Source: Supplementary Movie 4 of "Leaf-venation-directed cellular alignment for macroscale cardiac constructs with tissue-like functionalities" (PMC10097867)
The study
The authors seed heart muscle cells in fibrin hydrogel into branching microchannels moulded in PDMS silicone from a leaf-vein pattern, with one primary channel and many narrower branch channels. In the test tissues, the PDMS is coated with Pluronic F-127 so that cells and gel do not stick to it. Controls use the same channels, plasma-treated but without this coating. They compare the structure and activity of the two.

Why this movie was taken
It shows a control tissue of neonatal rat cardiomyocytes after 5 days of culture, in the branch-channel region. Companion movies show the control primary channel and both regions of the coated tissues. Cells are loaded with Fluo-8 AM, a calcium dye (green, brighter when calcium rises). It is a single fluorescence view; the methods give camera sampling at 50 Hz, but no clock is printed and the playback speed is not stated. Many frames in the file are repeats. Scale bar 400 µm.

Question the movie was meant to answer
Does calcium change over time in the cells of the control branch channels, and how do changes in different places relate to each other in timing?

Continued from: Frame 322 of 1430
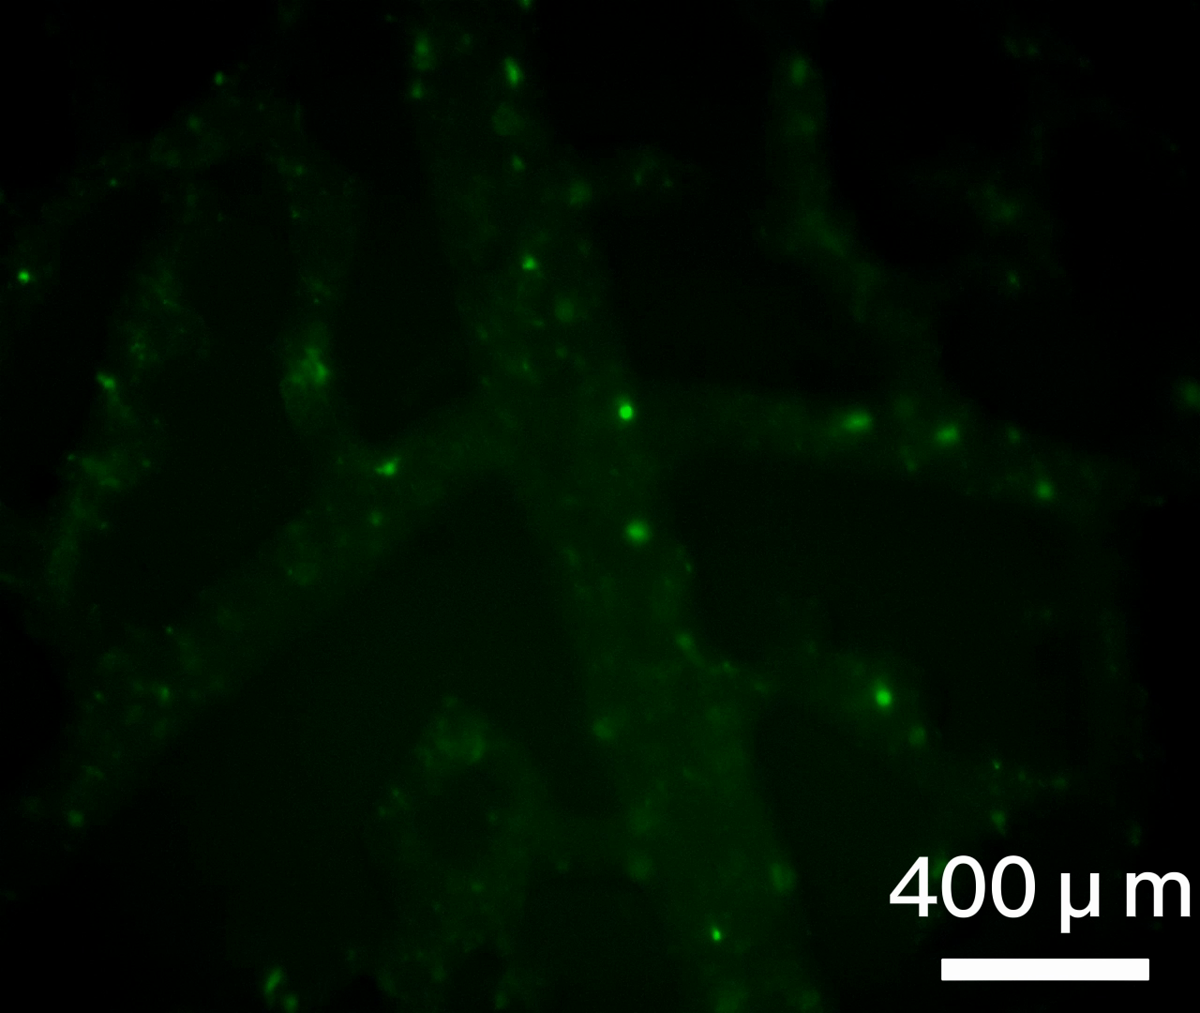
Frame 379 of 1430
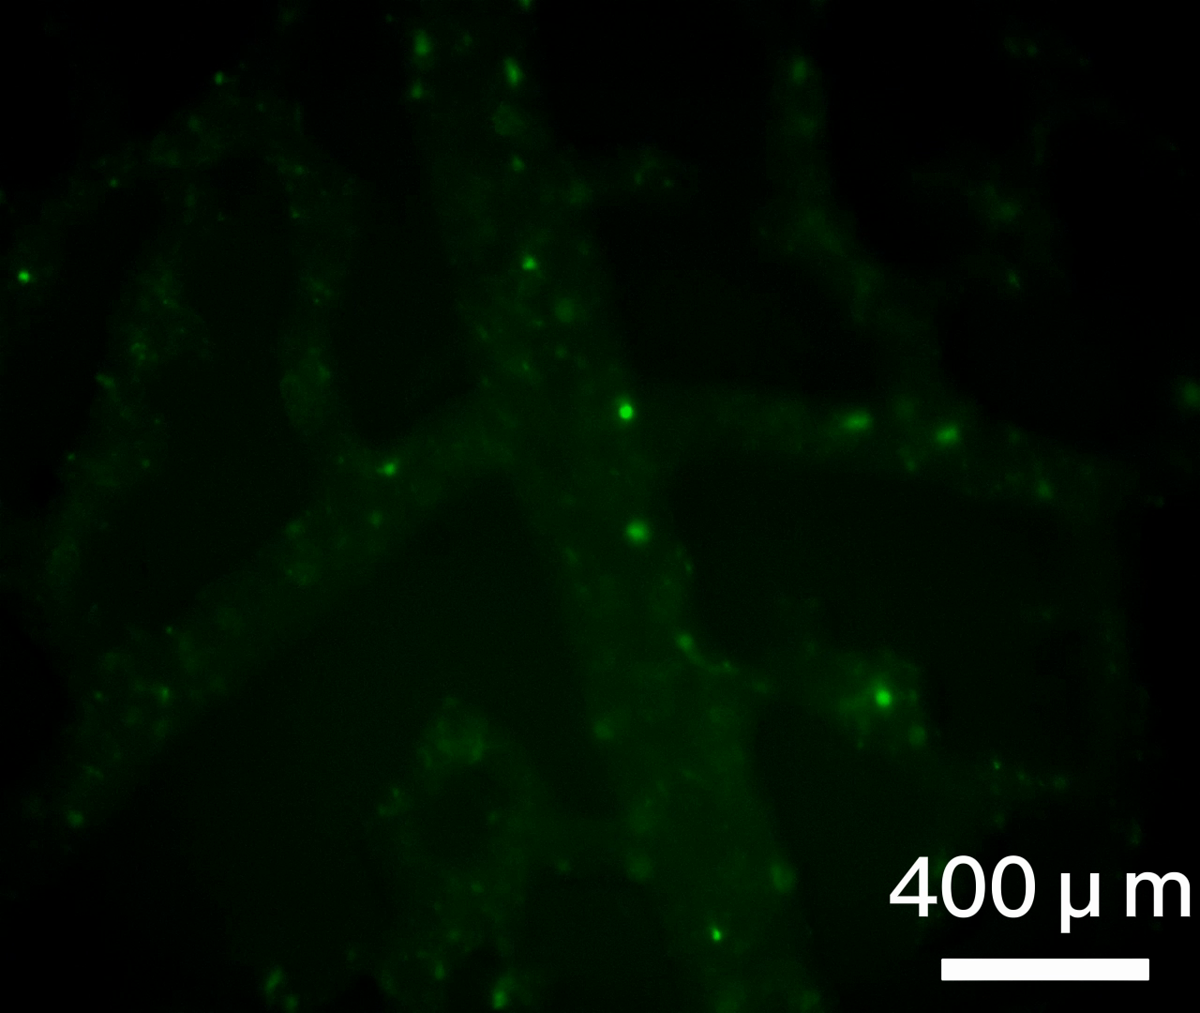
The outer-left island and the narrow-branch patch both clear calcium early, losing most of their Fluo-8 signal over similar periods. The outer-left cells fade almost as a unit, which fits a shared beat but does not prove conduction. The patch's oblique-branch partner again declines more slowly. As the patch starts to fall, a cell about 200 µm farther down the oblique branch brightens and stays up. The same order appeared after the patch's earlier transient, strengthening the case for a slow or delayed local link, though similar pacing rates could also produce it.

The wall-hugging cell fires a fourth time near mid-interval, its process brightening too. About four images later, cells over about 200 µm in the neighbouring lower-right branch light up together, the third firing of that island. The process points toward that branch, but no wave fills the gap and the island's previous firing had no such lead, so triggering is only a guess. The bright round cell within the island barely changes. A group around the lower part of the looped branch also fires, its third time, while the loop's top stays low, so even one small loop holds two independent islands.

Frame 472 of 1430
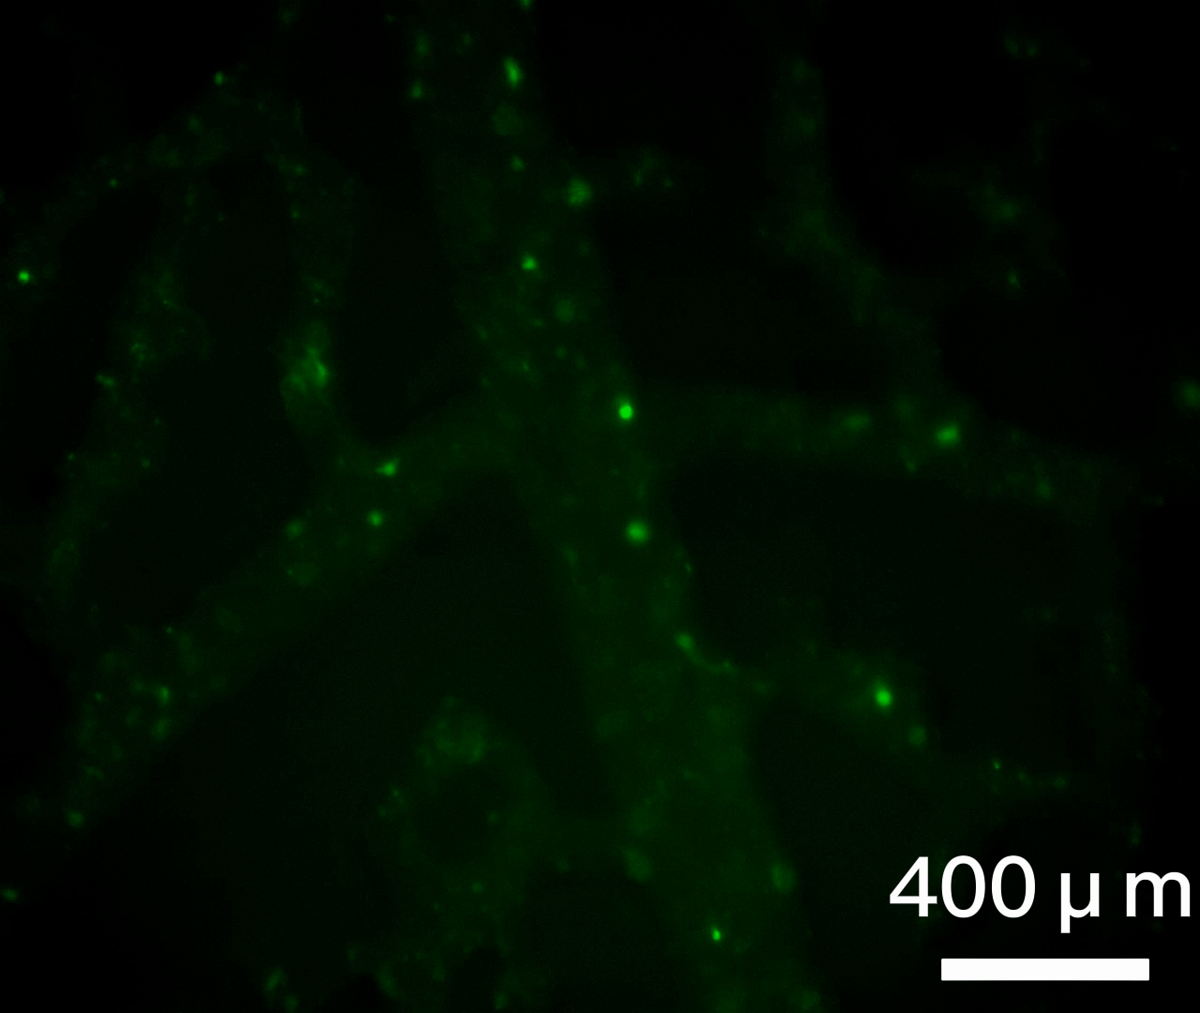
The shared rhythm of the right-hand branch and the branch joining it from above stops. Its cells beat together once more early on, as they have every six to seven images, but the next beats fail and calcium sinks below its former low point. Only a cell nearer the right-hand branch's outer end fires on, so the pacemaker or its connection has probably failed rather than every cell.

In the oblique branch, cells near mid-branch and farther down rise; the far-end group then fires a second time and clears quickly. With the narrow patch having led again, a delayed local link is plausible, though the lag is still too long for ordinary conduction. A cell close to the patch's partner fires alongside the far end, out of sequence. At the end the patch fires again and its partner brightens with it, a third pairing. The outer-left island stays dim, so its earlier near-coincidence with the patch now looks more like separate pacing.

The lower central group also fires, just after the lower-right island and while the wall-hugging cell was recently active. That cell then fires again, soon after the side-branch cell, but the central group stays low.

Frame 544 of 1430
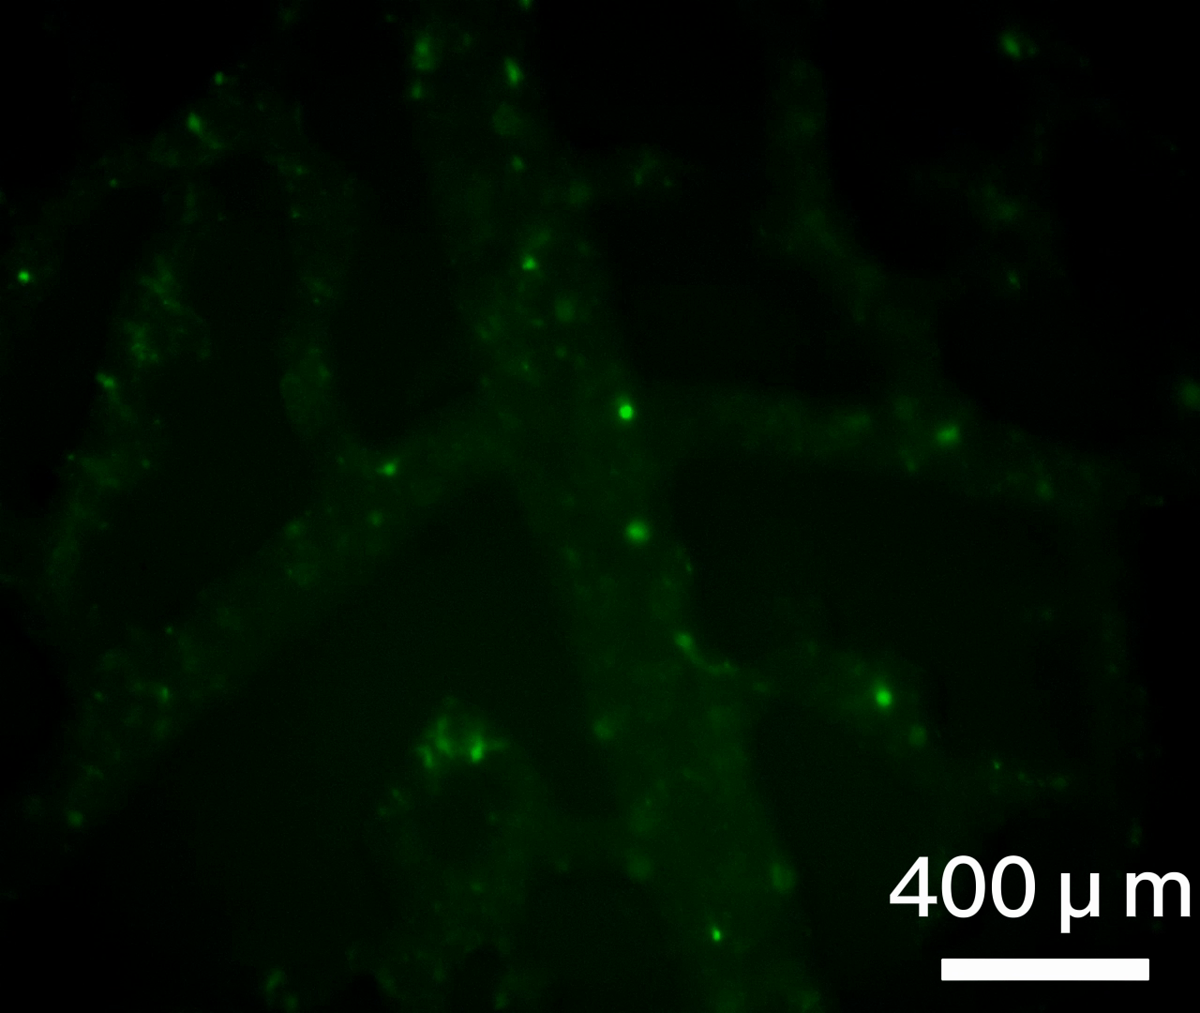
Two multicellular islands fire almost together late in this interval, after a spell in which the tissue was mainly recovering. The narrow-branch patch clears most of its calcium over the first half, and the side-branch cell fades too. The patch's partner again stays elevated longer, while its close neighbour on the oblique branch dims. A cell on the left margin of the lower central channel rises on its own around mid-interval, and the right-hand branches remain without their shared beat.

At the end, the top of the looped branch and over 500 µm of the outer-left branch brighten, the outer-left branch's upper part slightly ahead of its lower part, which fits excitation spreading within it. Single cells in the arch and upper central channel and the wall-hugging cell rise at about the same time. Abrupt onset within each island suggests local coupling. The two islands lie roughly 900 µm apart with no visible wave between them, so their match is probably chance. Steady bright round cells argue against a lighting change. The outer-left island now fires long after the patch, unlike their earlier near-coincidence, which strengthens the case for separate pacing.

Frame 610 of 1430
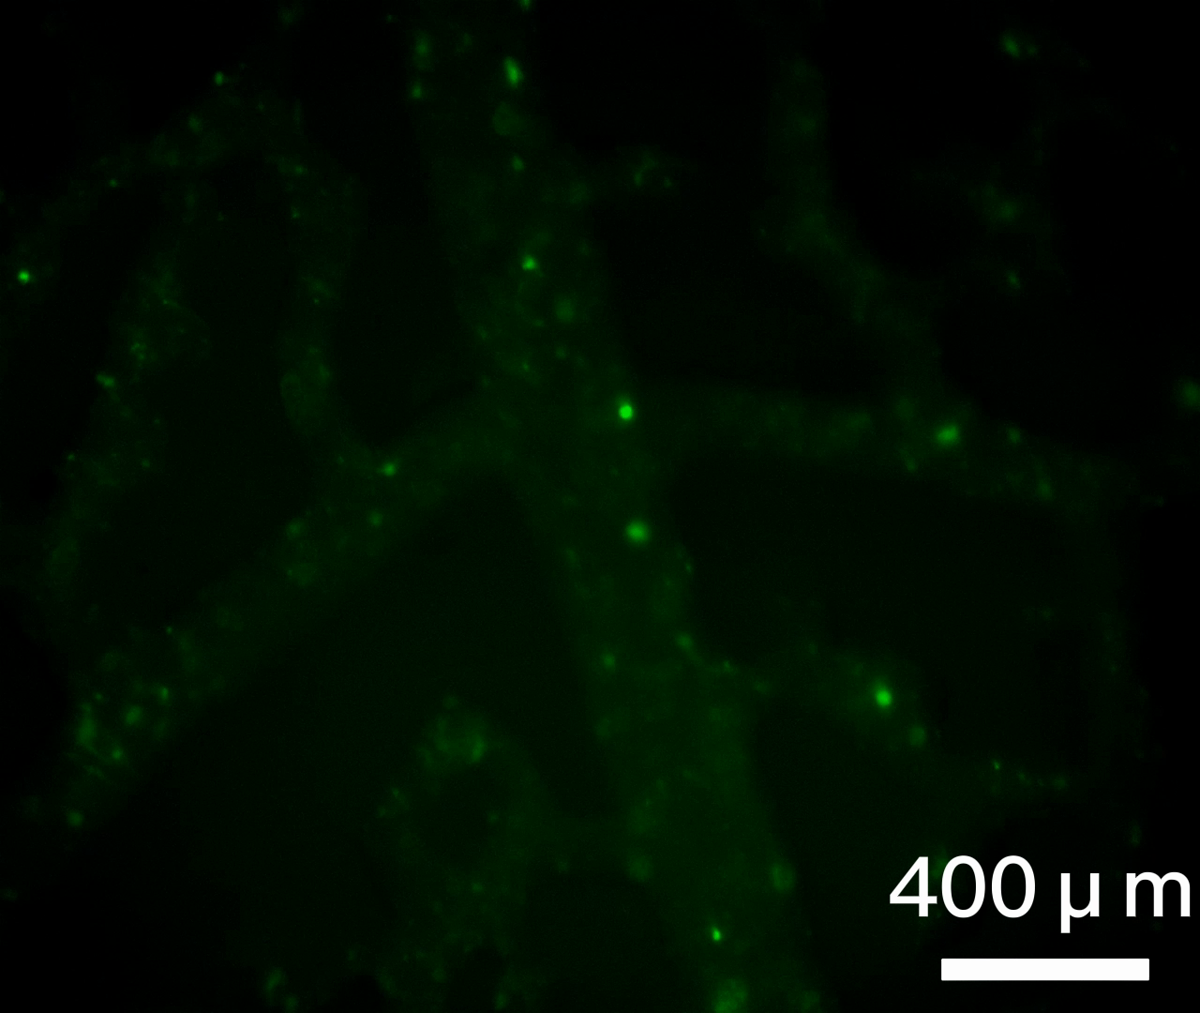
The far-end group of the oblique branch fires a third time, its main cells rising within about one image of each other. Just before, a few small cells at the group's inner edge flash and largely decay; they have flashed about every eight images from the start, mostly without recruiting the group, so even neighbours here can be uncoupled. Unlike the two earlier rounds, mid-branch cells stay dim until the far end is already bright. The narrow-branch patch had again fired well beforehand, but the patch, mid-branch, far-end order does not recur, which weakens the idea of a slow signal travelling down the branch.

Meanwhile the outer-left island and looped-branch cluster clear calcium, along with the arch and upper central cells that fired with them. The outer-left signal is largely down by mid-interval, while the loop declines more gradually, so the islands do not share one recovery course despite their matched onset. The wall-hugging cell also fades. Single-cell rises appear on the lower central channel's left margin, at its bottom and in the right-hand branch, with no wave between them.

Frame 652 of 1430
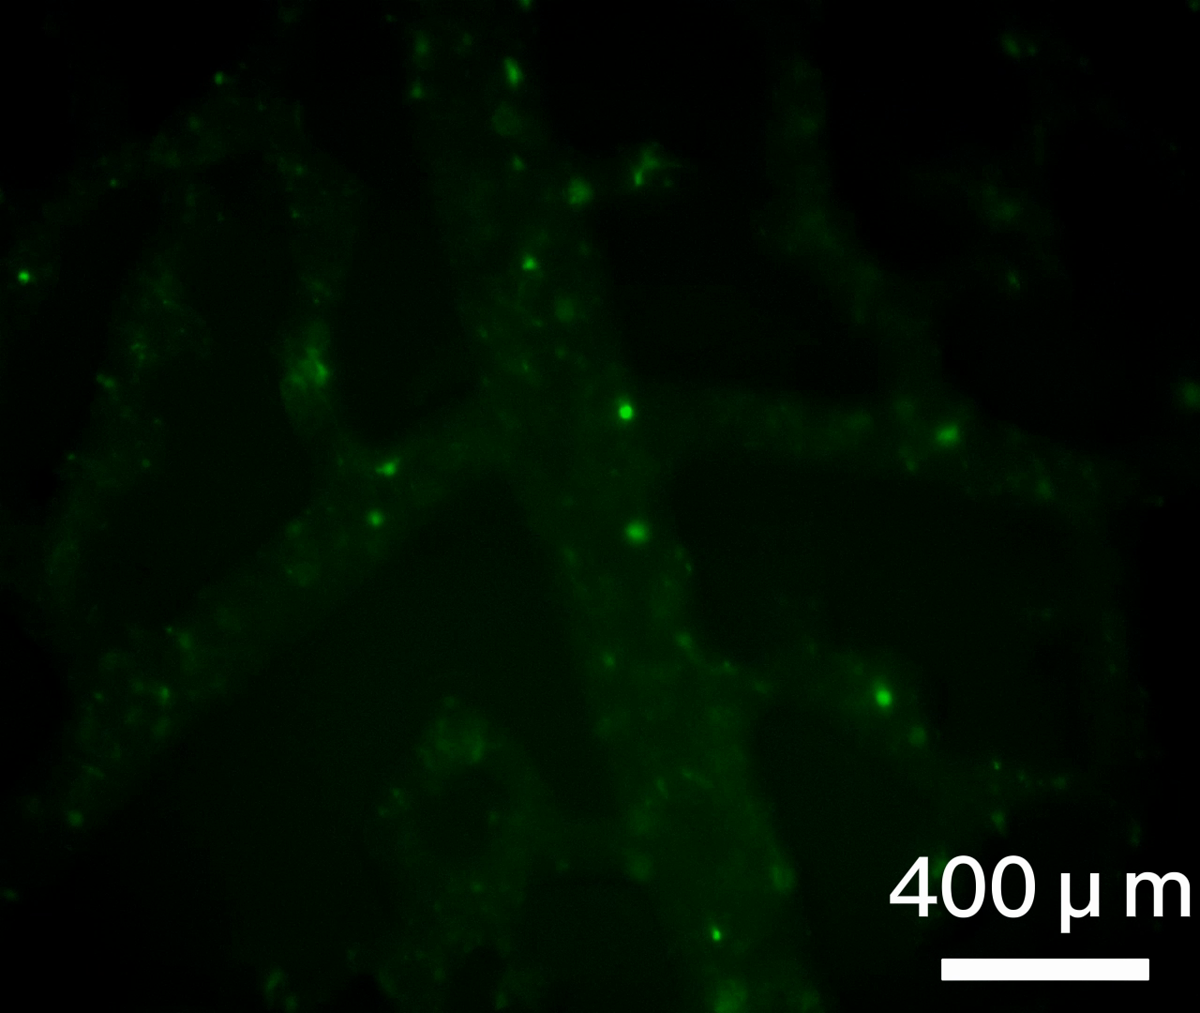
The narrow-branch patch starts another transient, and its partner at the oblique-branch junction brightens with it, a fourth recorded pairing that strengthens the case for a local link. This time the partner's close neighbour rises first and is already bright as the patch begins to climb, so the patch does not lead every cell around it.

The far-end group clears calcium through most of the interval, while a cell just inward of it flashes and then fades. Activity therefore appears at the far end, then this inner cell, the neighbour and finally the patch, roughly reversing the earlier order. That weakens my earlier case for a slow one-way link down the branch; local pacers drifting in and out of step explain both orders more simply.

Separately, the side-branch mouth cell fires again, and slender cells about 140 µm inside that branch follow slightly later, suggesting delayed local coupling or a shared trigger. No visible wave joins them to the patch.

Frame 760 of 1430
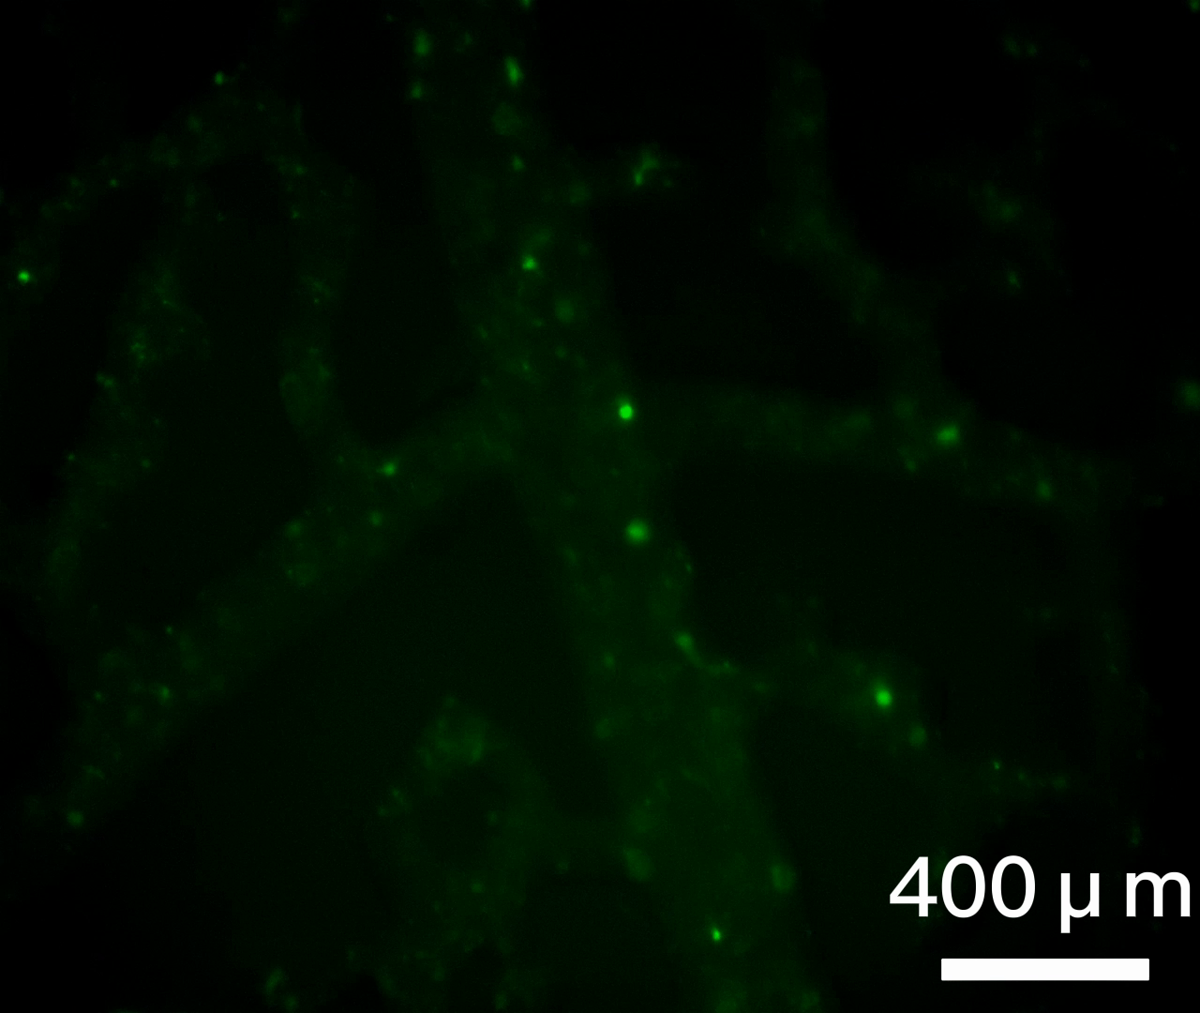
The lower central group fires again as one local island, and the wall-hugging cell fires with it. Slender cells already faintly raised in calcium brighten together early, outlining both margins, while the cell's body and process light up. The group's Fluo-8 signal is mostly down one sampled image later. This renewed match revives the possibility of intermittent coupling, perhaps through gap junctions or adherent gel, but the cell brightens again at the end while the group stays low, so it can evidently fire without it.

The lower-right island rises around mid-interval, after the central group; last time it fired first. That reversal argues against a fixed pacemaker driving both and favours local pacers drifting in phase.

The narrow-branch patch clears calcium over the first half, its partner again more slowly, and the side-branch cell gradually recovers. Late, a cell on the upper central channel's left margin brightens alone and cells in the upper-left branch rise modestly, with no tissue-wide wave.

